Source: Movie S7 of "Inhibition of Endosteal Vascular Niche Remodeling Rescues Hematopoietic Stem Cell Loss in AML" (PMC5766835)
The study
The authors use intravital microscopy of live, anaesthetised mice to study how acute myeloid leukemia (AML, driven by MLL-AF9) relates to blood vessels, stroma and healthy blood-forming cells in bone marrow and spleen.

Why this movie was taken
It is part of paired imaging of vessels and hematopoietic cells in control and AML-burdened mice. Left panel: healthy Flk1-GFP mouse; right panel: leukemic Flk1-GFP mouse. Each shows an area where a vessel branches. Green: Flk1-GFP+ endothelial cells; red: mTomato+ non-malignant hematopoietic cells; yellow: Cy5-dextran given to label the blood vessels. AML cells have no colour of their own here and appear as dark circles. Frames are maximum projections, one every 30 s for 15 min, with a printed clock. Dashed outlines and yellow arrows were added by the authors. The tissue is unsure: the legend text says spleen, the movie title says bone marrow. No scale bar is visible.

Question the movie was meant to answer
How do the vessel interior and the movement of blood and cells through it compare between the healthy and the leukemic mouse over time?

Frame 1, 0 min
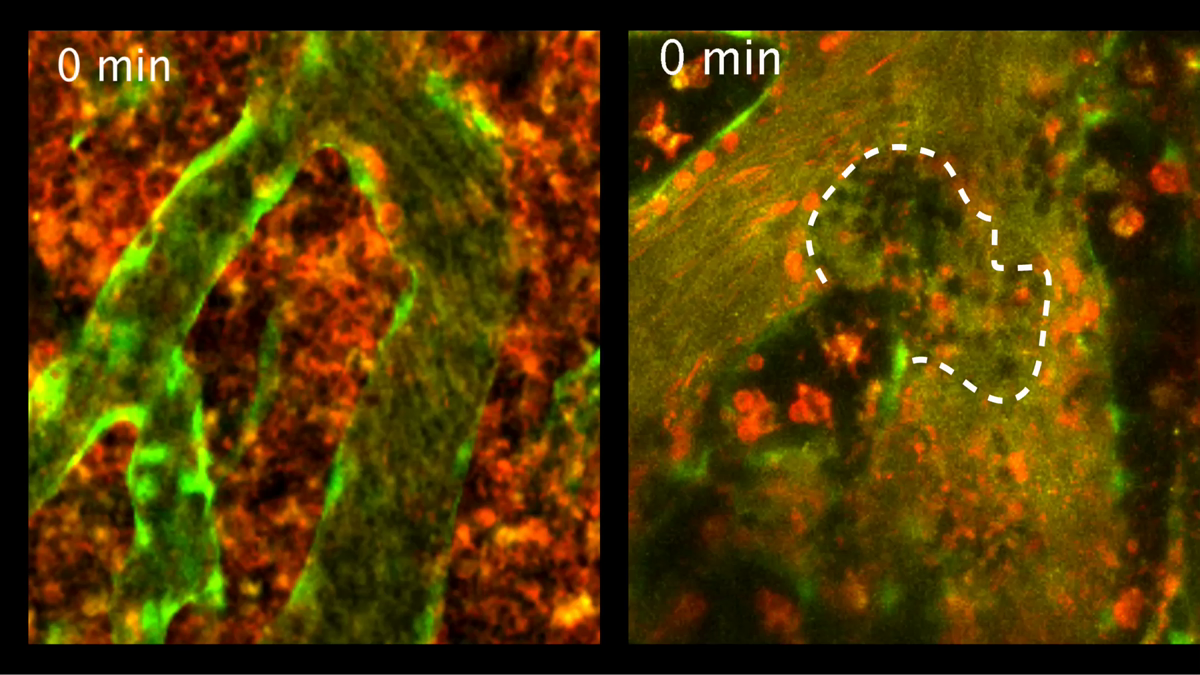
Blood here runs through branching, thin-walled vessels whose Flk1-GFP+ endothelium separates flowing plasma, marked by Cy5-dextran, from tissue packed with blood-forming cells. Those cells normally cross this wall to enter the circulation, so the lumen should carry cells without storing them. The movie probes whether that still holds when AML fills the organ (spleen or marrow; the labelling is inconsistent).

In the healthy mouse, mTomato+ hematopoietic cells crowd right up to the vessels, and Flk1-GFP traces much of the wall. The wide branch holds dextran with fine streaks along its axis and few resolvable cells, as expected if blood cells pass too fast to be captured as whole shapes.

In the leukemic mouse, mTomato+ cells outside the vessel are sparse in a largely dark space, probably occupied by unlabelled AML cells, and Flk1-GFP is patchy along the wall. Stretched mTomato+ profiles along one branch suggest cells in motion, whereas rounder ones in the other suggest slower or attached cells. At the fork, the outlined mass contains dark, dextran-excluding circles, likely AML cells, mixed with mTomato+ cells. It may be an aggregate within the lumen, but a projection could overlay cells outside the wall, and one frame cannot show whether it is stationary.

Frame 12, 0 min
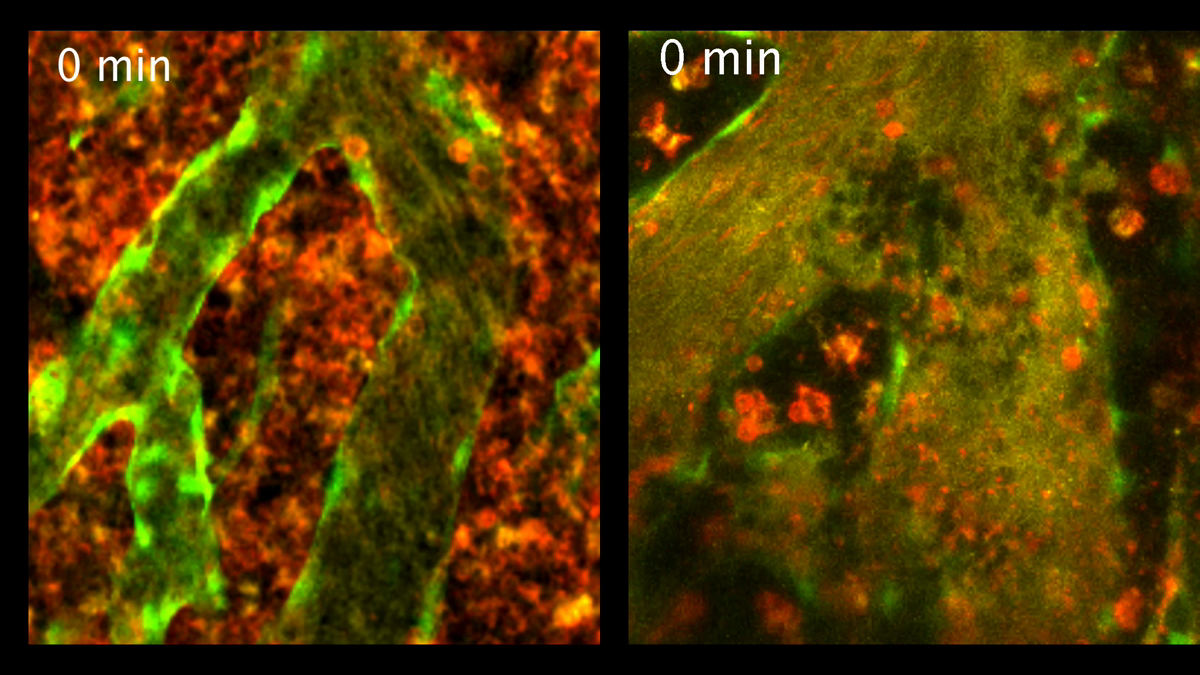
In the leukemic vessel, the cell mass at the fork stays put while the blood around it is renewed, so it behaves like a retained aggregate rather than cells in transit. Over what is probably a single 30 s step, the dark, dextran-excluding cells (likely AML) keep much the same grouping at the fork, as do those near the opposite wall. Meanwhile the stretched mTomato+ profiles along the side branch disappear, different small ones take their place, and rounded mTomato+ cells appear just beyond the mass. Adhesion to endothelium or to neighbouring cells could hold the mass in place, but two time points cannot separate this from very slow movement or cells lying outside the wall.

In the healthy vessel, the mTomato+ cells lining the fork have rearranged: the elongated and round cells there are replaced by one round cell at the apex, and another appears near the far wall. This suggests brief wall contact, perhaps rolling, though individual cells cannot be matched across the gap. Endothelium and surrounding tissue hold position on both sides, so tissue drift does not explain this turnover.

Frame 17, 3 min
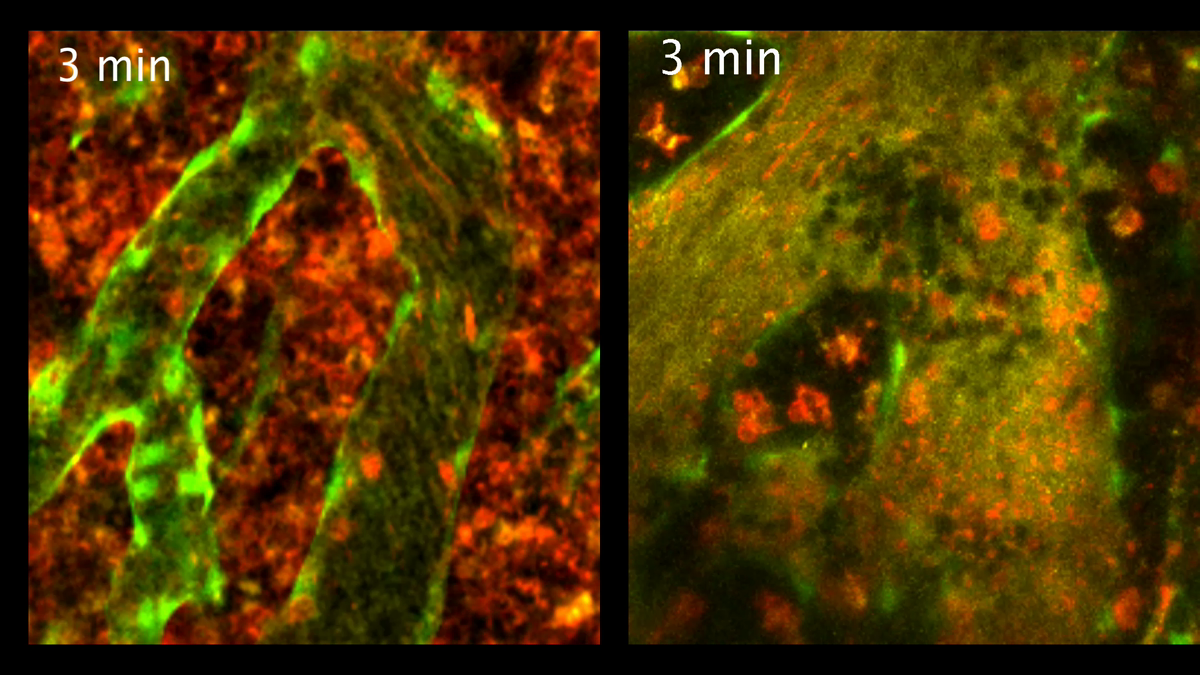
Over three minutes, the leukemic vessel retains its dark, dextran-excluding cells while other cells keep passing, which strengthens the case for a held aggregate. The dark cells at the fork and opposite wall keep their overall grouping with modest local shifts, so at least some are probably anchored to endothelium or to each other; sustained slow drift should have displaced the whole group. Stretched mTomato+ cells keep being replaced along the side branch, showing that this route remains open. Between the mass and the opposite wall, most mTomato+ cells turn over, and a larger cluster forms near that wall by 3 min. One rounded mTomato+ profile, however, settles between the two dark groups at about 1.5 min and is still there at 3 min, so a healthy cell may be held among them. The mass may narrow the passage and slow cells there, though adhesion could do the same. Projection still leaves their depth uncertain.

In the healthy vessel, round mTomato+ cells keep appearing along the walls of both branches and vanishing, and streaks return at the fork, but no mass builds up. This fits brief rolling or slow passage near the wall beside faster flow. The branched mTomato+ cells outside the leukemic vessel, possibly macrophages, stay put.

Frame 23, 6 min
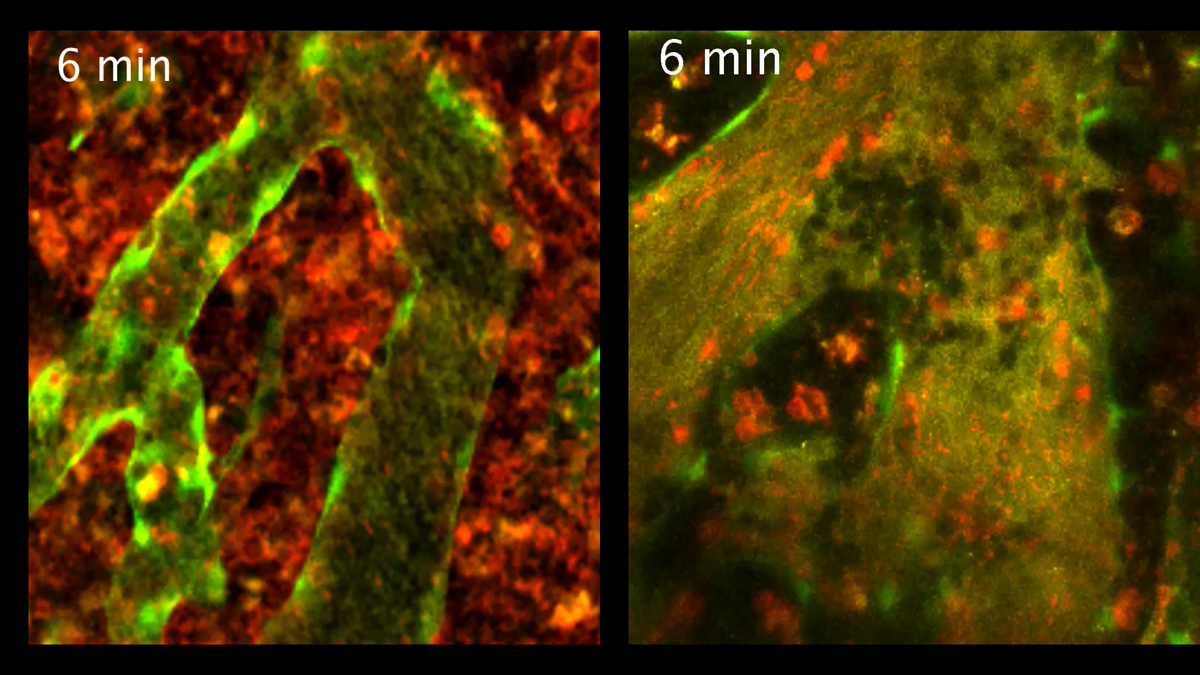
In the leukemic vessel, the aggregate of dark, probably AML cells outlasts another three minutes of blood flow and seems to hold at least one healthy cell. The dark cells still occupy the fork, with local rearrangement at the mass's edges, as expected if they are loosely held to each other or to endothelium. The mTomato+ profile that settled between the two dark groups stays within about a cell's width of its place to 6 min, more than four minutes in all. Most mTomato+ cells nearby are more mobile: the cluster near the opposite wall thins within about a minute, leaving scattered cells and a small group in the gap by 6 min. That weakens my earlier suggestion of sustained slowing there. More mTomato+ cells, stretched and rounded, then appear along the side branch up to the mass's border. This could be a pulse of cells or locally slower flow.

In the healthy wide branch, cells still change from frame to frame. In the narrow branch, however, one round mTomato+ cell appears and holds its place for about two minutes, probably through adhesion to the wall. Healthy vessels can therefore retain single cells too; the contrast so far is that no multicellular mass forms around it.

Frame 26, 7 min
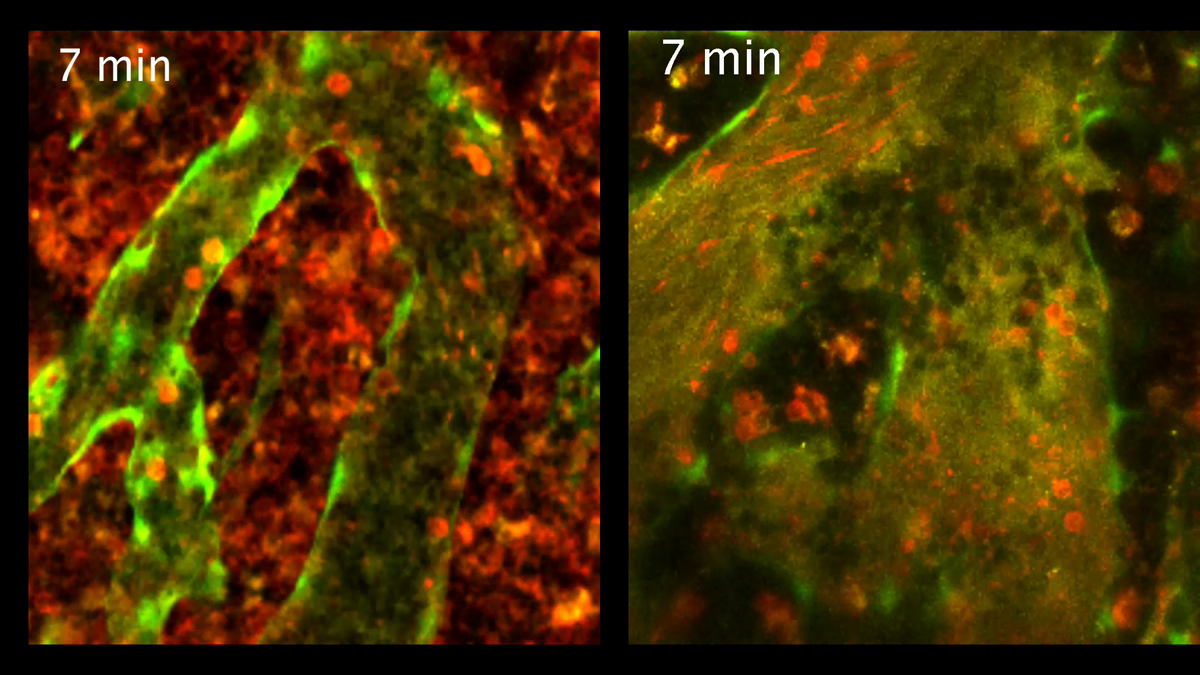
The leukemic aggregate now rearranges abruptly as a whole, which shows how loosely it is bound. Between 6 and 7 min the dark, probably AML cells lose much of their earlier arrangement at the fork and near the opposite wall, and almost no mTomato+ cell in the gap between them keeps its place, including the one held until 6 min. Endothelium and stroma do not move, so the change lies within the vessel. Afterwards dark cells appear along the side-branch wall beside the fork, where only stream had run, and more of them crowd the upstream part of the gap. Held cells may have slid and resettled, or a batch of arriving cells may have lodged; the frames cannot separate these. Stretched mTomato+ profiles in the side branch fall to a few, line up along the mass's border, then reappear elsewhere in the branch, so this route stays open.

The healthy vessel can slow or hold several mTomato+ cells at once without forming a mass. In its narrow branch, the site filled at 4 min is still occupied by a round cell or small group, about 3.5 minutes in all, and another cell sits against the wall where the lower branch divides for at least 30 s, probably through weak adhesion. Pairs elsewhere in this branch are gone or replaced by the next frame, and cells in the wide branch keep changing. Slow, wall-near traffic is thus normal here.

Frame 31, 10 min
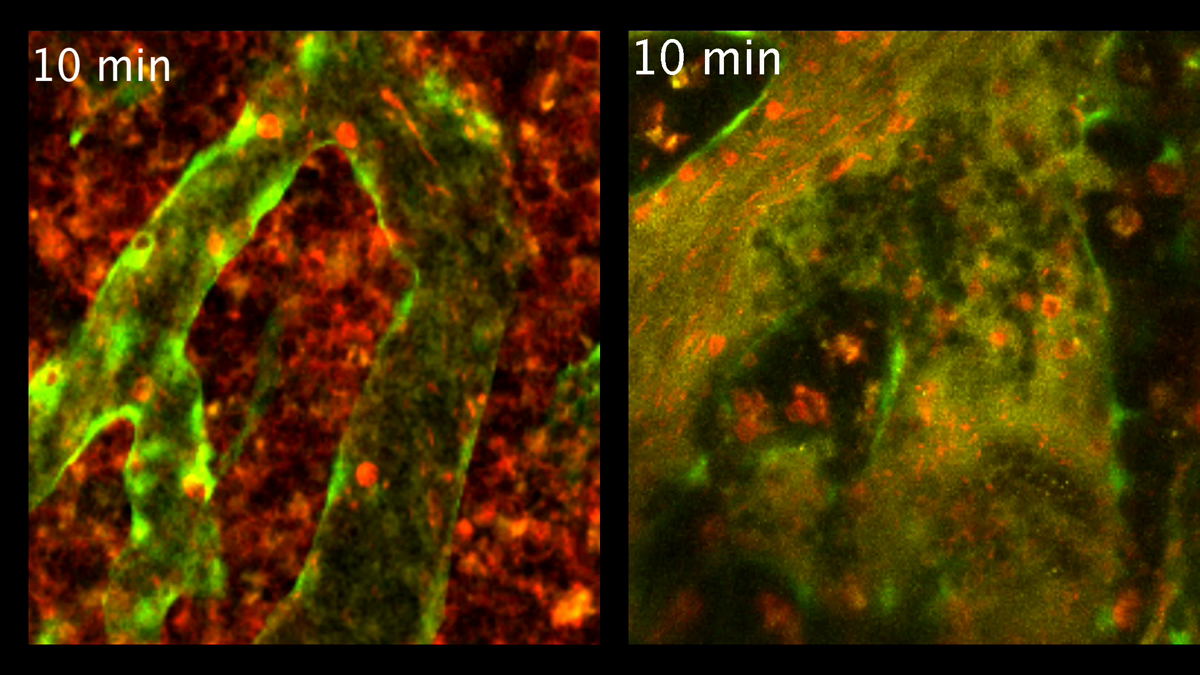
In the leukemic vessel, the rearranged aggregate settles into a larger and steadier mass that holds healthy cells as well as leukemic ones. Dark, probably AML cells at the fork, in the gap and near the opposite wall keep nearly the same places from 8 to 10 min, moving less than they did before the rearrangement. Along the side-branch wall, dark cells now extend past the fork and also become steadier, so the mass has spread in that direction; cells that slid along the wall or arrived and stuck could both produce this. Among the dark cells near the opposite wall, one mTomato+ cell stays almost fixed from 7 to 10 min and a second nearby holds for about two minutes, probably attached to endothelium or to the mass. Stretched profiles keep changing in the side branch, so blood still passes beside it. The dextran-poor patch farther along the main branch appears only at about 10 min, too briefly to call a new aggregate.

In the healthy narrow branch, a cell near the lower division stays for about a minute, then is gone from that site. Successive positions of a pair along the inner wall fit slow rolling toward the fork, though identities are uncertain. In the wide branch, wall-near cells keep turning over and do not accumulate.

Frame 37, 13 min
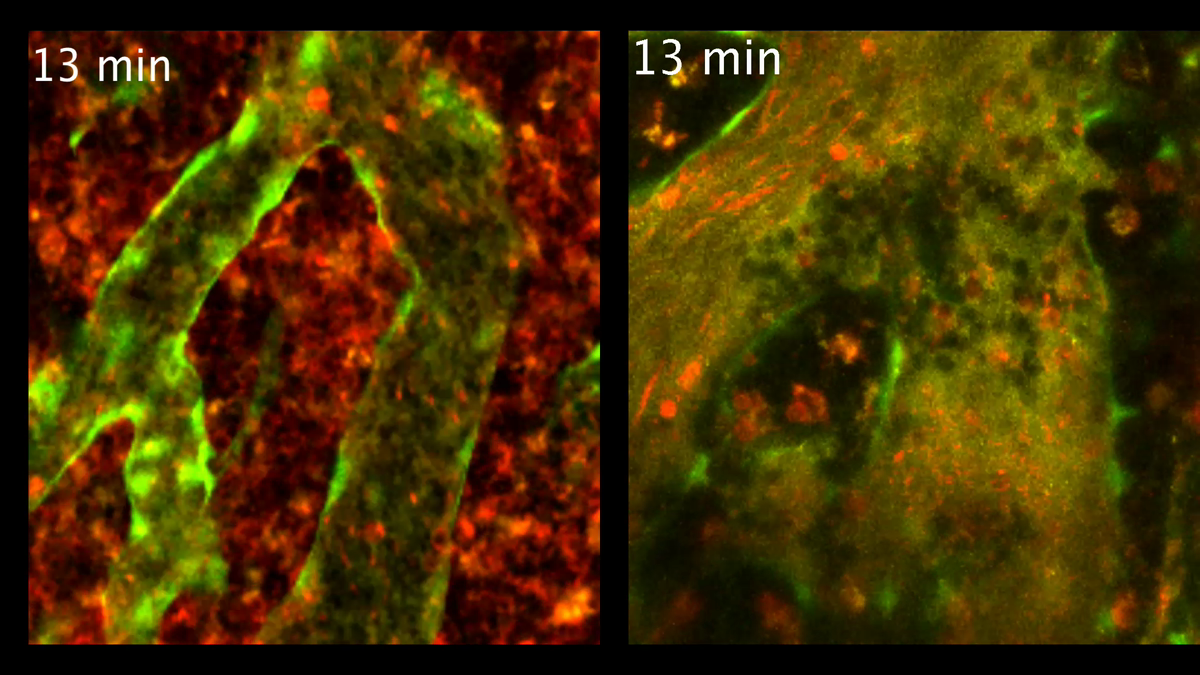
In the healthy narrow branch, mTomato+ cells now clear toward the fork, which supports slow rolling rather than firm arrest. A pair on the inner wall is followed over about two minutes by cells at positions progressively nearer the apex. By 13 min, few round cells remain in this branch, including at the lower division, though individual identities are still uncertain. The wide branch likewise gains several round cells around 12 min and loses most of them by the end.

In the leukemic vessel, the dark, probably AML aggregate keeps its spread form, including the extension along the side-branch wall. Its cells near the opposite wall barely move until about 11.5 min and then begin to shift, as expected of loose attachment. Stretched mTomato+ cells keep turning over beside the mass. Of the two mTomato+ cells held near the opposite wall, both are recognisable until about 12 min, some four minutes or more in all, but only smaller, irregular signals remain by 13 min. They may have moved, detached or changed depth, so healthy cells could be held there only for minutes. The dextran-poor patch farther along the main branch first deepens, losing about half its usual dextran signal by 11 min, then shrinks and largely refills, so it was not a lasting aggregate; a passing pocket of packed blood cells or unevenly mixed plasma could explain it.

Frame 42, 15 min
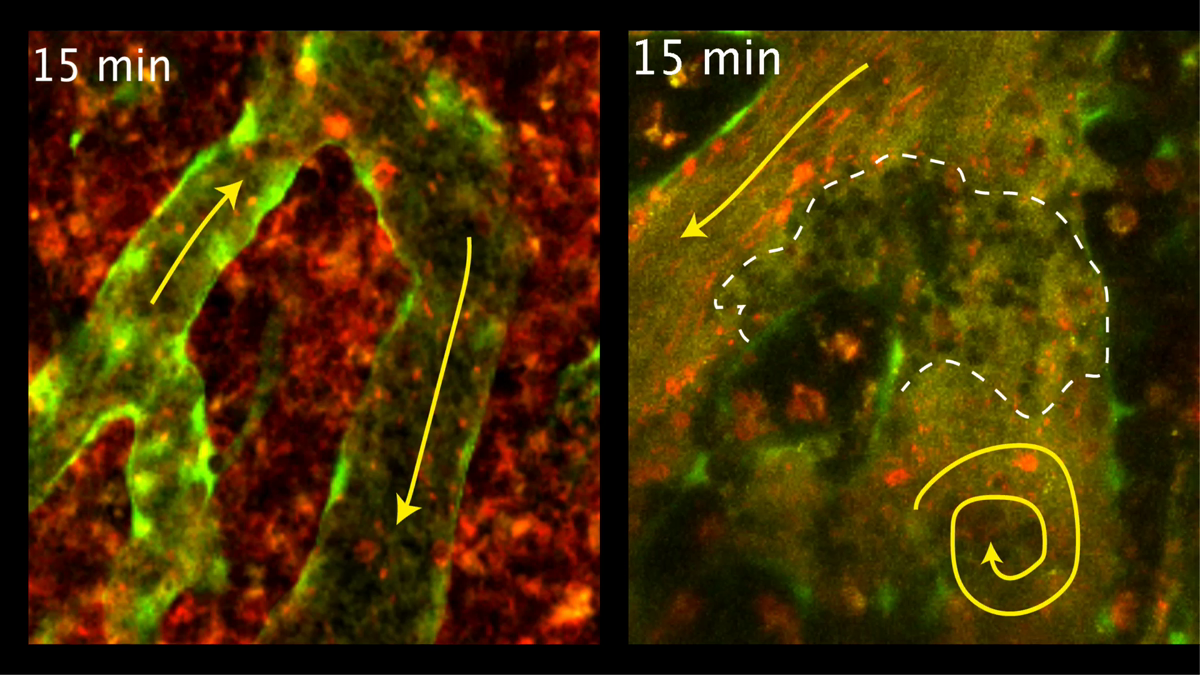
In the leukemic vessel, the aggregate of dark, probably AML cells lasts to the end but loosens in part. Dark cells remain at the fork and along the side-branch wall, while those in the upstream part of the gap thin and shift more than they did a few minutes ago. In the side branch, mTomato+ cells stay stretched along the authors' arrow and keep being replaced, as expected of steady flow past the outlined mass. Beyond the mass, where the authors draw a swirl, small mTomato+ profiles change completely at every step and few are left by 15 min. They surround a faint patch of mTomato+ and dark signal that has kept its place through the movie; it could be cells lodged in slow flow or tissue above or below the lumen. Recirculation fits, but 30 s sampling cannot trace the swirl itself. The mass probably disturbs flow there, and weak shear could in turn help cells stick.

In the healthy vessel, the arrows run up the narrow branch and down the wide one, agreeing with the earlier rolling toward the fork. Three round mTomato+ cells enter view near the top of the wide branch around 14 min and are gone from those sites within one step, while others appear at the apex and inner wall. Through 15 minutes, cells slow or pause here, but no mass forms.

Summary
Flk1-GFP+ endothelium lines vessels that should carry blood cells onward without storing them. In the healthy mouse, blood runs up the narrow branch, round the fork and down the wide one. mTomato+ cells roll or pause near the wall, and one narrow-branch site stays occupied for about 3.5 min (4 to 7.5 min); the cells then clear, and no mass forms through 15 min.

In the leukemic mouse, dark, dextran-excluding cells, probably AML, occupy the fork throughout, but not in one fixed arrangement. Until about 6 min the mass holds with local shifts. Near 7 min it rearranges abruptly while the stroma stays still, and dark cells then extend along the side-branch wall and crowd the upstream gap. The new arrangement is steadier from 8 to about 11.5 min, then loosens in the gap, while the side-branch extension remains at 15 min. Sliding of held cells or lodging of arriving ones explains this better than division within minutes. Stretched mTomato+ cells keep streaming down the side branch, while beyond the mass they change at every step.

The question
The movie answers partly. The healthy lumen stays open and renews its cells, as the changing round cells at 3, 7 and 10 min show. The leukemic lumen holds a long-lived mass that spreads along the side-branch wall (compare 6, 10 and 15 min). The 15 min outline also reaches the opposite wall, but dark cells were already there, outside the outline, at 0 min. Blood appears divided between a stream past the mass and a disturbed pocket beyond it. The swirl rests mainly on the authors' drawing, because 30 s sampling cannot trace cells, and a patch at its centre stays still throughout. Projection leaves depth and degree of blockage uncertain, the dark cells' identity is inferred, and one differently shaped fork per mouse cannot establish that leukemia causes the difference.

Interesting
First, the aggregate holds for minutes, gives way at about 7 min and settles again in a spread form. This suggests weak, renewable adhesion. AML blasts can induce selectins and VCAM-1 on endothelium through IL-1β and TNF-α (PMC7603052), and endothelial selectins support blast adhesion (PMC6770432), but nothing here reports these molecules. I am confident of the rearrangement, less so of its cause; labelled AML cells, fast volumetric imaging, flow measurement and adhesion blockade would test it.

Second, a few mTomato+ cells stay among the dark cells for four minutes or more (1.5 to 6 min, and about 7.5 to 12 min); the first is lost when the mass rearranges. The mass may trap healthy cells, or weak flow may let them adhere. Confidence is moderate, since they could lie above or below it; three-dimensional tracking with myeloid and platelet markers would help.

Third, in the healthy mouse the narrow branch has brighter Flk1-GFP and more lingering cells than the wide one. Vessel type or lower shear could favour rolling. The GFP difference is clear here, the link tentative; measuring flow speed, selectins and VCAM-1 across many vessels would test it.

